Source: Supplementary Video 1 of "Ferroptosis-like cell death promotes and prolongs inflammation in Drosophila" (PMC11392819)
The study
The authors wound the ventral epithelium of living Drosophila embryos with a laser and use three-colour live imaging to study cell death at the injury and how macrophages deal with it.

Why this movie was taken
It is part of the basic description of laser wounds. mCherry-moesin (red) labels the epithelium; lifeact-GFP (green) labels actin in macrophages, which lie just beneath the epithelium. Far-red annexin V (white), a probe widely used to label dying cells, was injected into the space between the vitelline membrane and the epithelium. No inhibitor is mentioned. Layout: top left, red; top right, annexin V; bottom left, green; bottom right, all three merged. The thin white curves outline the embryo; the asterisk marks the laser target. Embryos are stage 15 unless stated otherwise; frames are spinning-disc maximum projections of z-stacks. The printed clock (min:s) runs from -00:30, before wounding, to 30:00; 62 frames, so about 30 s apart. Scale bar 10 µm.

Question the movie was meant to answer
Does annexin V labelling in the epithelium change after a laser wound, where and when, and what do the macrophages do over the same period?

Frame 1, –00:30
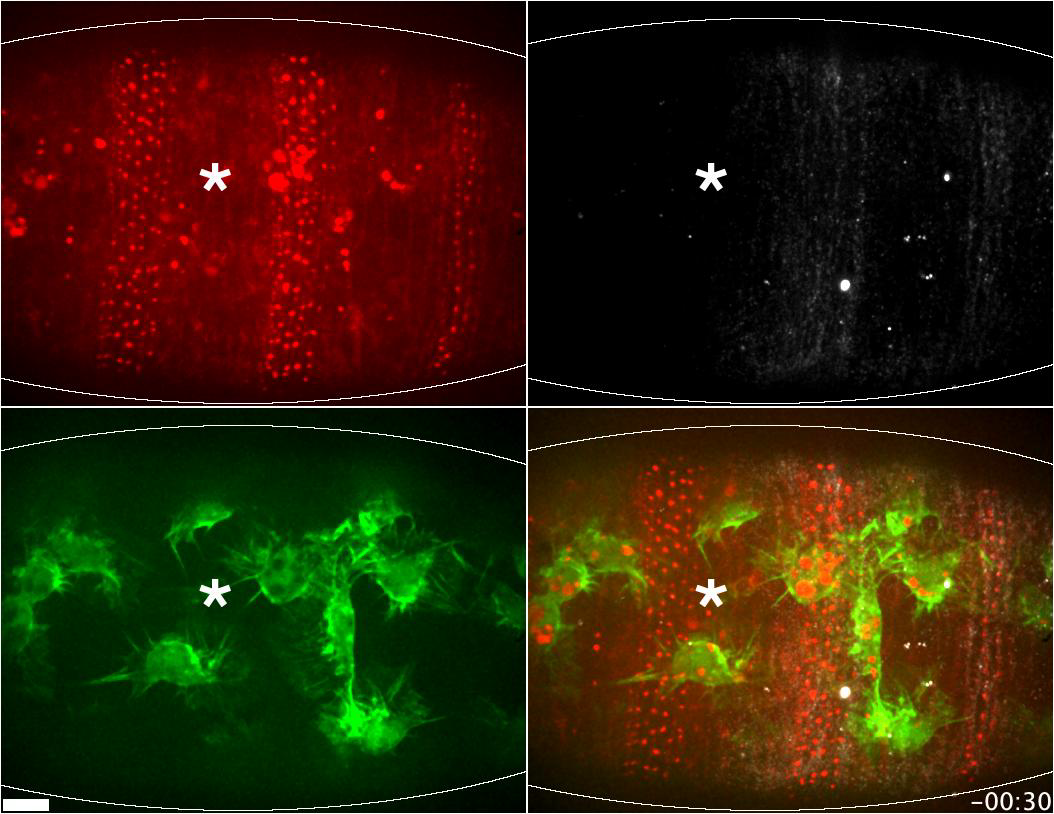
The ventral epithelium at stage 15 is a single sheet that seals the embryo and is beginning to build its cuticle. mCherry-moesin, which binds cortical F-actin, picks out rows of puncta in segmental belts, most likely the actin-rich protrusions that prefigure denticles; smoother epithelium lies between. Macrophages crawl just beneath, surveying the tissue and clearing cells that die during development. Lifeact shows them unwounded but active, with actin-rich ruffles and spikes, some in contact with neighbours. Several contain round mCherry-positive bodies, most conspicuously the cell beside the target, probably phagosomes holding earlier meals.

Annexin V binds phosphatidylserine, which healthy cells keep on the inner leaflet of the plasma membrane. It can label a cell that exposes this lipid during apoptosis, or one whose ruptured membrane lets the probe in, so labelling alone will not identify the type of death. Injected outside the epithelium, it should reach the apical surface first.

Before wounding, the target, between two denticle belts, is essentially unlabelled. Faint speckle over the other two belts in view, but not the one on the far side of the target, probably reflects uneven or surface-held probe, and the few bright spots lie away from the target. Macrophages surround the site without converging on it. The laser will test where and when labelling appears, and whether they respond.

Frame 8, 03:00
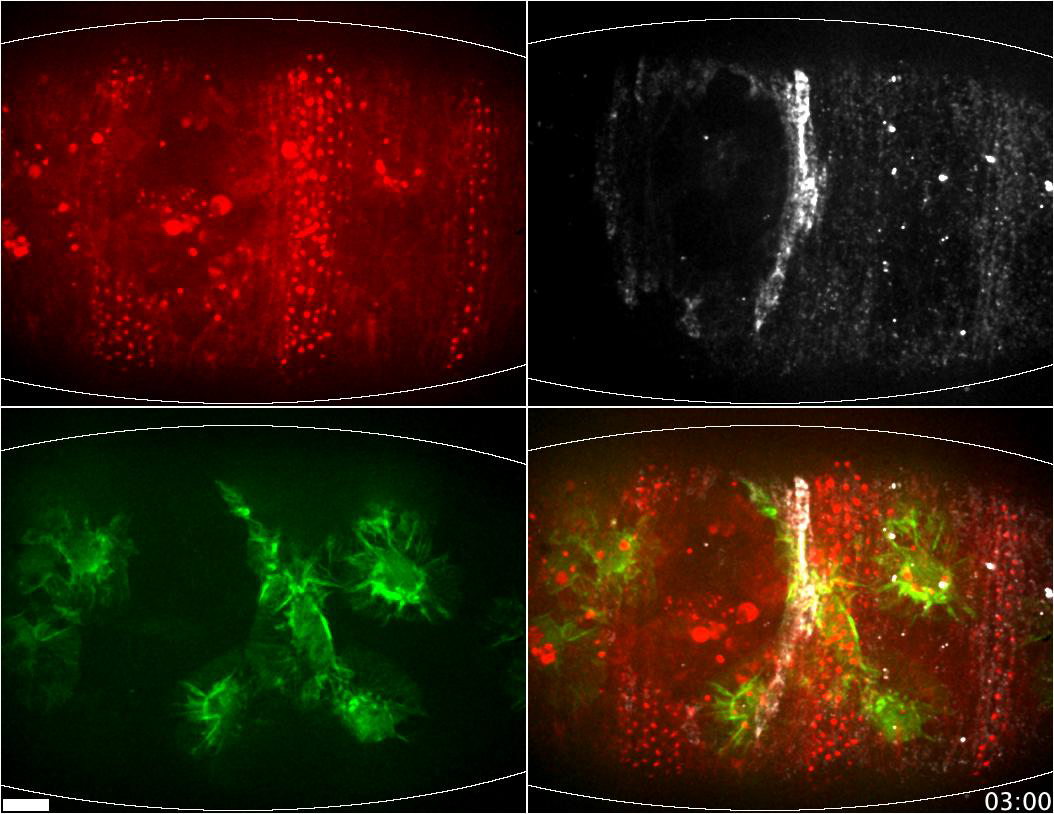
The laser opened the epithelium between the belts, and damaged membrane bound annexin V within about a minute. At 00:30 label lines the margin beside the intact belt and begins at the ends, while the far edge is barely above background. By 01:30 the belt-side edge is intense, then brightens only modestly, and by 03:00 weaker label outlines most of the remaining margin around an almost unlabelled centre. The centre has probably lost its membrane, while edge cells expose or admit the probe. This is too fast for classical apoptosis; membrane rupture fits better, though calcium-triggered lipid scrambling in damaged but surviving cells remains possible. The far edge labels late and weakly, perhaps because less probe had reached that side before wounding.

The neighbouring belt loses its moesin puncta in mid-segment, so damage extends into it, and the two flanking belts move about 3 µm apart by 03:00, as expected when cut tissue recoils. mCherry-positive bodies lie in the gap without surrounding lifeact, probably debris or cargo from a damaged macrophage.

Macrophages have not entered. The nearest draws back from the target and stretches along the labelled rim, perhaps pulled by that recoil, while others extend spikes and lamellae around the gap.

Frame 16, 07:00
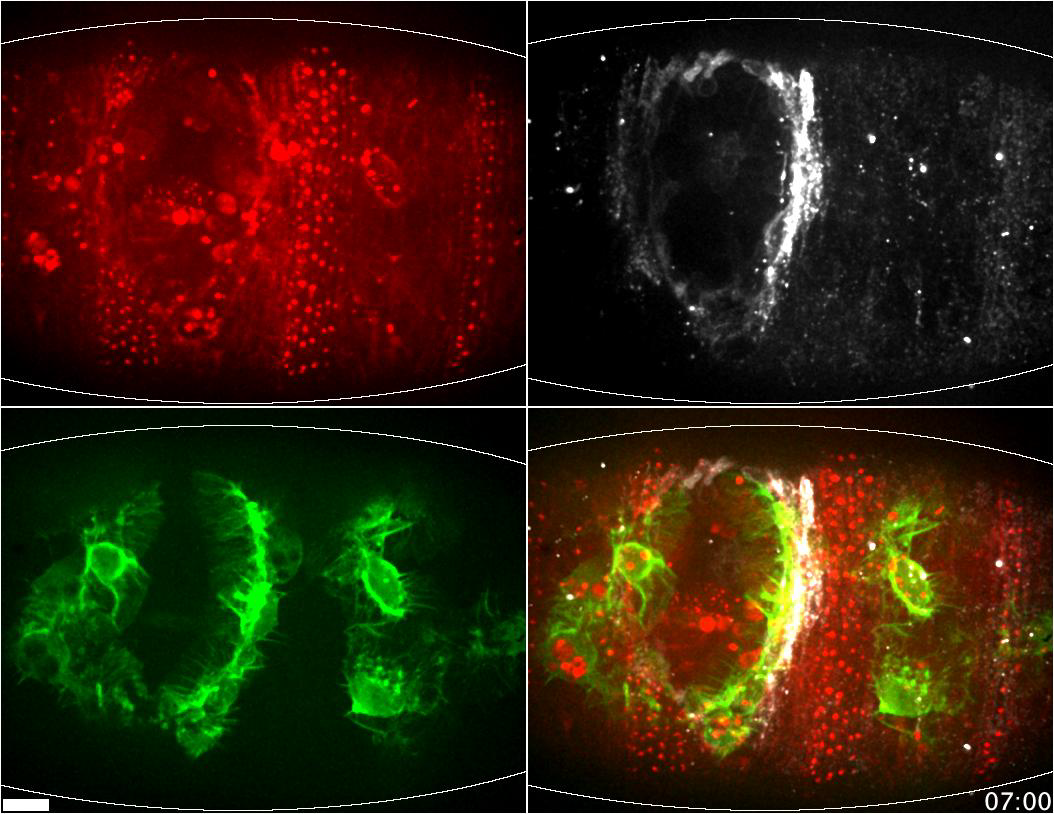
Macrophages have switched from surveying to recruitment. By about 05:00 the cells on the belt side have merged into a nearly continuous file along the wound margin; the one that had lain beneath the belt moves into it, and contact with a neighbour farther out is lost. Their lifeact-rich spikes and thin lamellae now reach into the gap. Across the wound, macrophages spread toward it more gradually, one with a rounded, actin-rimmed body. Directed protrusion suggests attraction to damage signals, rather than only the recoil I proposed earlier, though the signal is not visible here.

Annexin V now marks a nearly complete ring: the far edge and both ends gain label, and the belt side gains puncta and strands along its inner border. Slow probe entry or delayed lipid exposure could explain this. The centre stays largely unlabelled, consistent with membrane loss. Macrophages overlap the labelled rim, but clear engulfment of it is not visible, and the flanking denticle belts have hardly moved, so closure is not yet evident.

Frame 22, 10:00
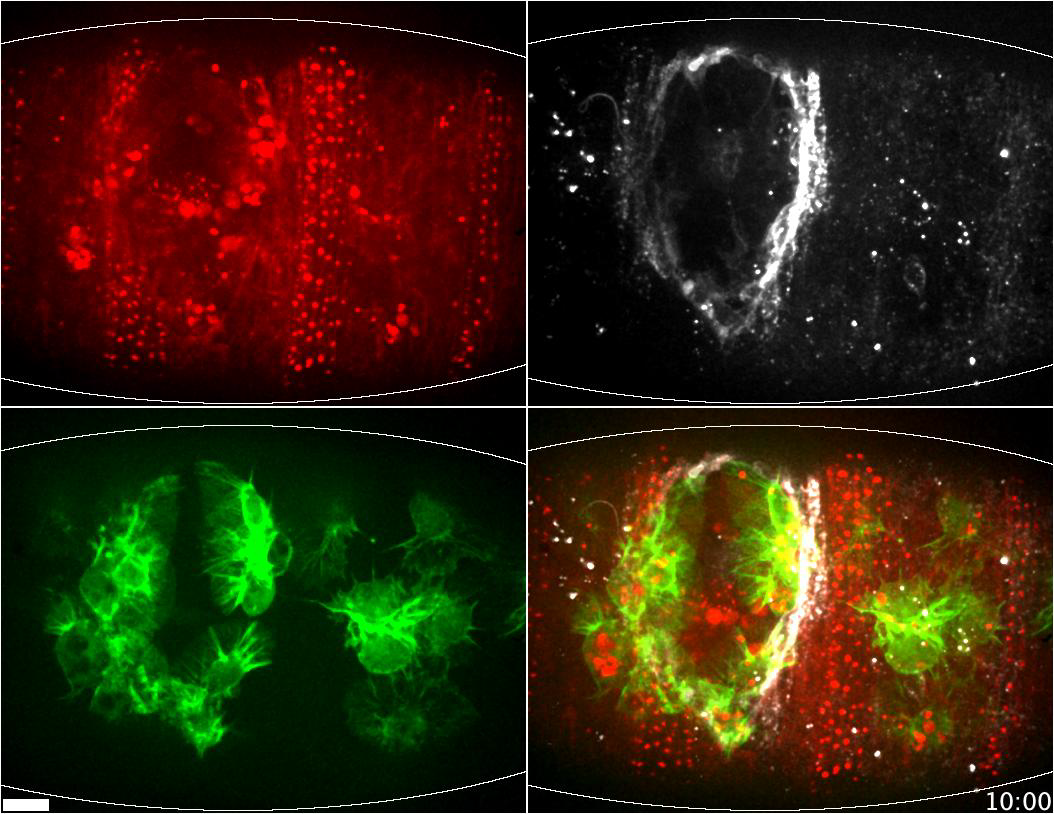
Macrophage recruitment continues, and the cells across the wound from the intact belt now close in. The rounded cell there loses its smooth outline and spreads along the margin, while another, farther out, carries its cluster of mCherry-positive cargo several micrometres toward the wound.

The belt-side file separates between about 09:30 and 10:00, leaving two cells with dense, splayed spikes. They were neighbours in contact, not fused, and each is probably pulling its contents behind its own front. Annexin V remains strong on the rim they expose, so this label probably belongs to damaged epithelium rather than to macrophages, and it has not been cleared.

Beyond the belt, two macrophages meet by about 08:30 and remain overlapped, with thick actin bundles near their contact and some spikes pointing toward the wound. Contact normally helps disperse embryonic macrophages, so a damage cue may be competing with repulsion, but they have not crossed the belt.

The annexin V ring sharpens at one end without clearly shrinking, so closure is still not evident.

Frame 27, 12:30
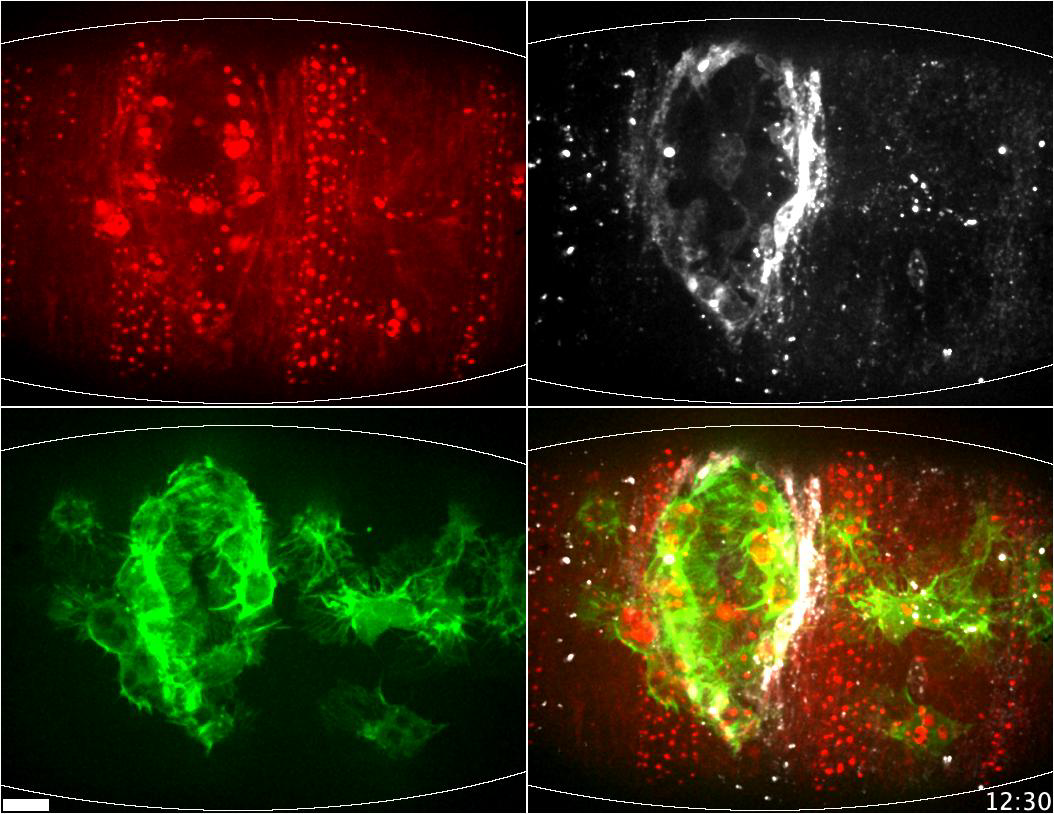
Macrophages from both sides now sheet over the wound bed. Facing lamellae advance steadily, meet first at one end by about 11:30–12:00, and leave only a narrow actin-free slit by 12:30. The two belt-side cells that had separated touch again through a thick actin-rich arm, which has largely withdrawn by 12:30, so these contacts look dynamic. On the belt side the mCherry-positive cargo moves inward, suggesting that cell bodies follow their fronts; across the wound, the cargo-laden cell gains another several micrometres.

Beyond the belt, the overlapped pair pulls apart into an elongated chain, and another cell spreads spikes beneath the belt, so recruitment now extends under it.

Annexin V keeps its bright rim but gains faint, scalloped films and puncta inside it. These could be membrane debris displaced by macrophages, newly labelled material, or early uptake; the projection cannot separate them. The central mCherry debris remains, so clearance is unproven. Moesin streaks sharpen alongside the belt-side margin, possibly stretched or contracting epithelium, but closure is still slight.

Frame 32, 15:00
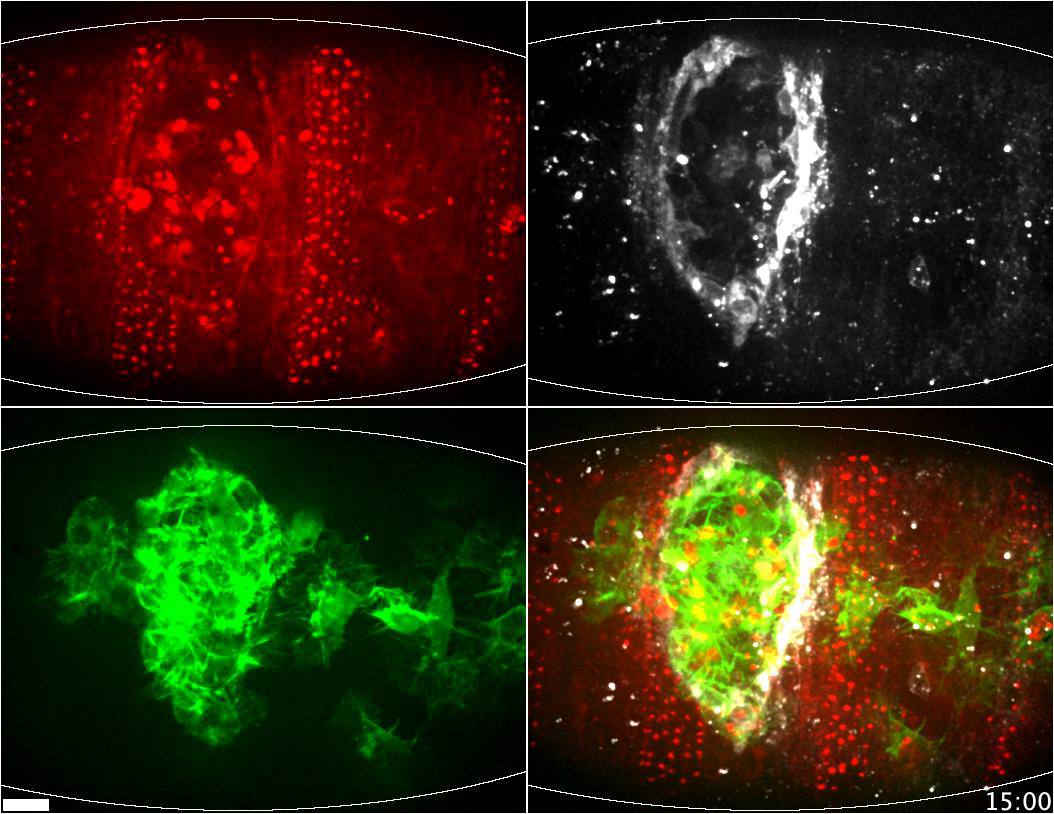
Macrophages complete their sheet over the wound bed, and recruitment now delivers cells from beyond the belt. The remaining slit shrinks to a small hole by 13:30 and is gone by 14:00. Where fronts meet, smooth lamellae give way to dense, criss-crossing actin bundles, probably because crowded cells overlap and keep ruffling rather than dispersing.

The macrophage beneath the belt reaches the crowd by about 14:00, while the chain behind it resolves into separate cells, the leader moving under the belt. Across the wound, the large mCherry-positive cargo moves farther inward, and smaller bodies now scatter across the bed, consistent with incoming cargo or redistributed debris.

Annexin V stays intense on the belt-side rim. Bright puncta and a short rod appear just inside it, within the macrophage-covered area, so displaced fragments or early uptake are both possible. Covering the bed has therefore not cleared the rim. Curved moesin streaks sharpen along both margins, perhaps early actin-cable assembly or stretched edge cells, but the ring has narrowed little.

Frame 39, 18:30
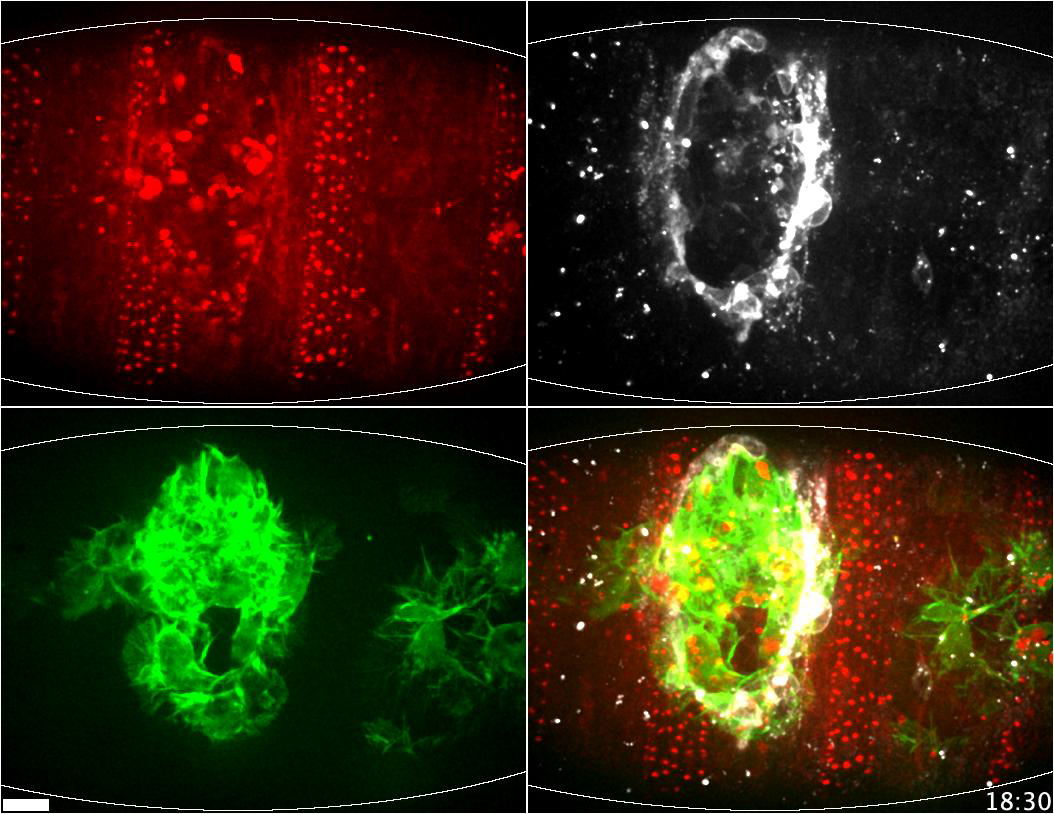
Macrophages reorganise rather than holding a fixed cover. Toward one end of the wound their sheet parts from about 16:30, and by 18:30 a clear gap of about 60 µm² lies between rounded or elongated cells, probably because some retract while others pull their bodies toward the margin. The earlier cover was therefore transient.

Recruitment from the belt side also splits. The macrophage beneath the belt joins the crowd by about 16:30 and spreads along the rim. The cell behind it loses contact, points a spike at the wound, then withdraws that front and fans spikes beside its neighbour, so it stalls beyond the belt.

Annexin V-positive membrane is now remodelling. The inner rod disappears and small hollow circles line the belt-side rim, either early phagosomes or vesiculating membrane. A rounded swelling begins on the rim's outer side at about 17:00, near the newly arrived macrophage, is distinct by 17:30 and stands out clearly at 18:30. At one end of the wound another hollow, leaf-shaped profile has formed. The swellings resemble necrotic blebs, though uptake is possible. The rim persists, and the epithelial opening has closed little.

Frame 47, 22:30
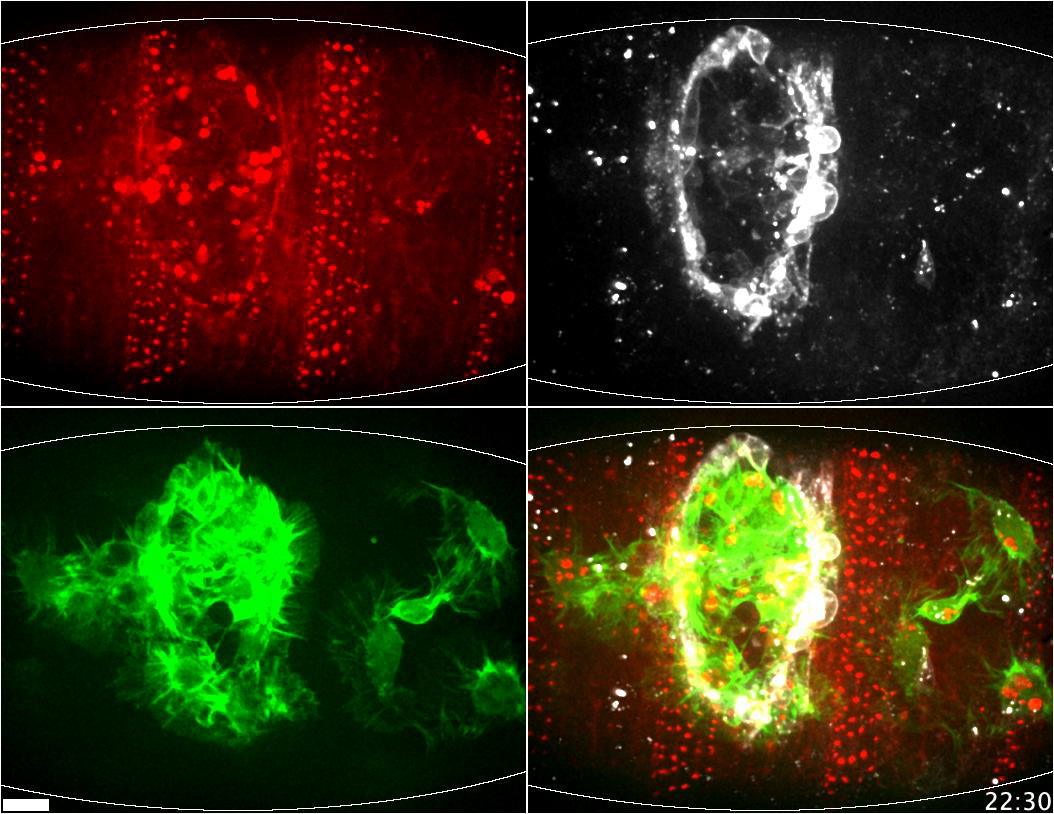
Macrophages again reseal most of the wound bed, and the damaged rim changes faster than they clear it. Their gap shrinks to small holes by 22:30, while the recruit from beneath the belt is no longer distinct from the belt-side crowd, whose front bristles with spikes pointing away from the wound, over the annexin V rim.

That rim gains a small hollow swelling next to the first by 19:30 and a large, smooth one farther along by 22:00, while the first persists. None has a clear actin cup, favouring necrotic blebbing over phagosomes. Annexin V also marks rods and branching strands inside the ring, probably membrane debris being pulled or probed by macrophages.

Beyond the belt, the stalled spindle-shaped cell stays behind and its neighbour overtakes it. From about 19:00 that neighbour spreads a broad spike fan toward the wound and its body follows, covering about 10 µm by 22:30 and sliding over an annexin V-positive spindle that lies beyond the belt. Across the wound, a cargo-bearing macrophage now trails the crowd, probably another recruit.

Moesin outlines the margin more continuously, consistent with actin-cable assembly, yet the opening barely narrows.

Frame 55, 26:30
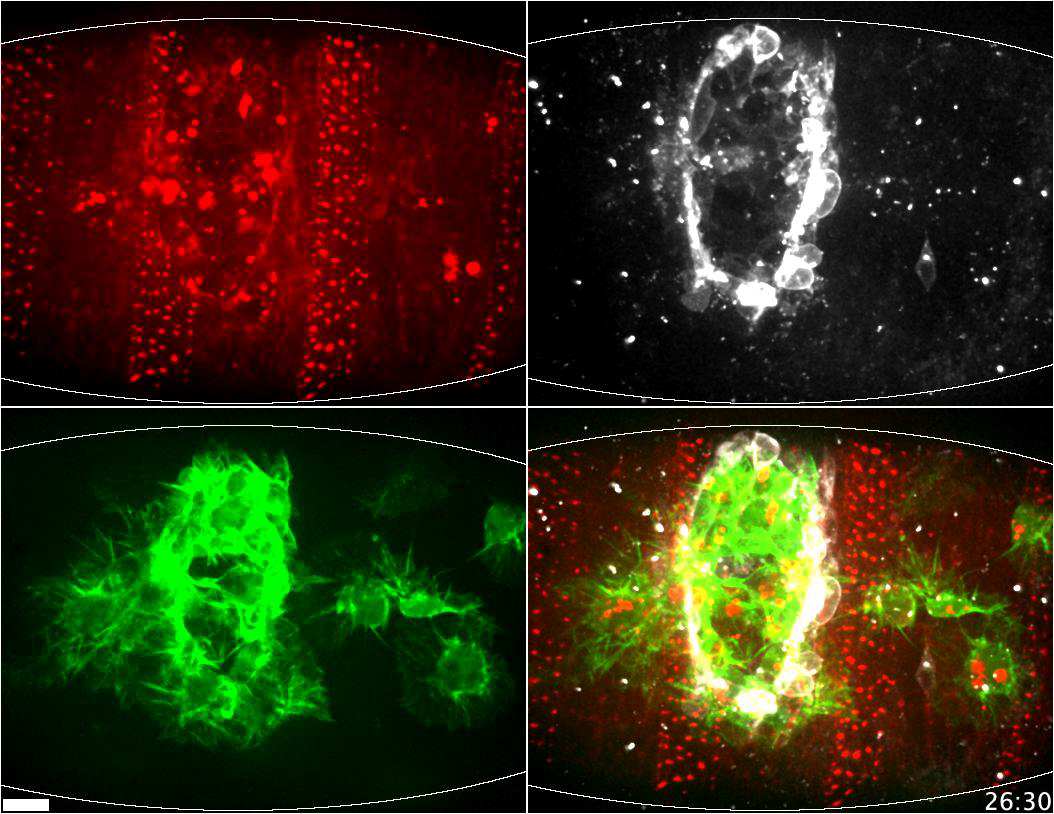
Macrophages lose continuous cover over the wound bed again, as cell bodies and actin concentrate along both margins. The small hole enlarges by 24:00, briefly crossed by thin actin arms; by 26:30 a cell spans the bed between two openings. Diffuse annexin V-positive material lies in one opening without surrounding lifeact, so it is probably debris not yet engulfed.

The rim keeps blebbing: the upper belt-side swelling is gone by 24:00 while its neighbour persists, and others round up toward both ends of the wound. A macrophage fan overlaps the lost swelling as its edge thickens, then breaks into spikes and withdraws. That could be uptake or rupture, since no labelled vesicle can be followed inward.

Across the wound, the trailing cargo-bearing recruit joins the crowd. Beyond the belt, the cell that had overtaken its stalled neighbour turns: it moves mainly sideways and only a few micrometres nearer the wound, rounds up and touches that neighbour again. It leaves behind, still labelled, the stationary annexin V-positive spindle it had overlapped. Another cargo-bearing cell advances nearly 10 µm. The ring narrows only slightly.

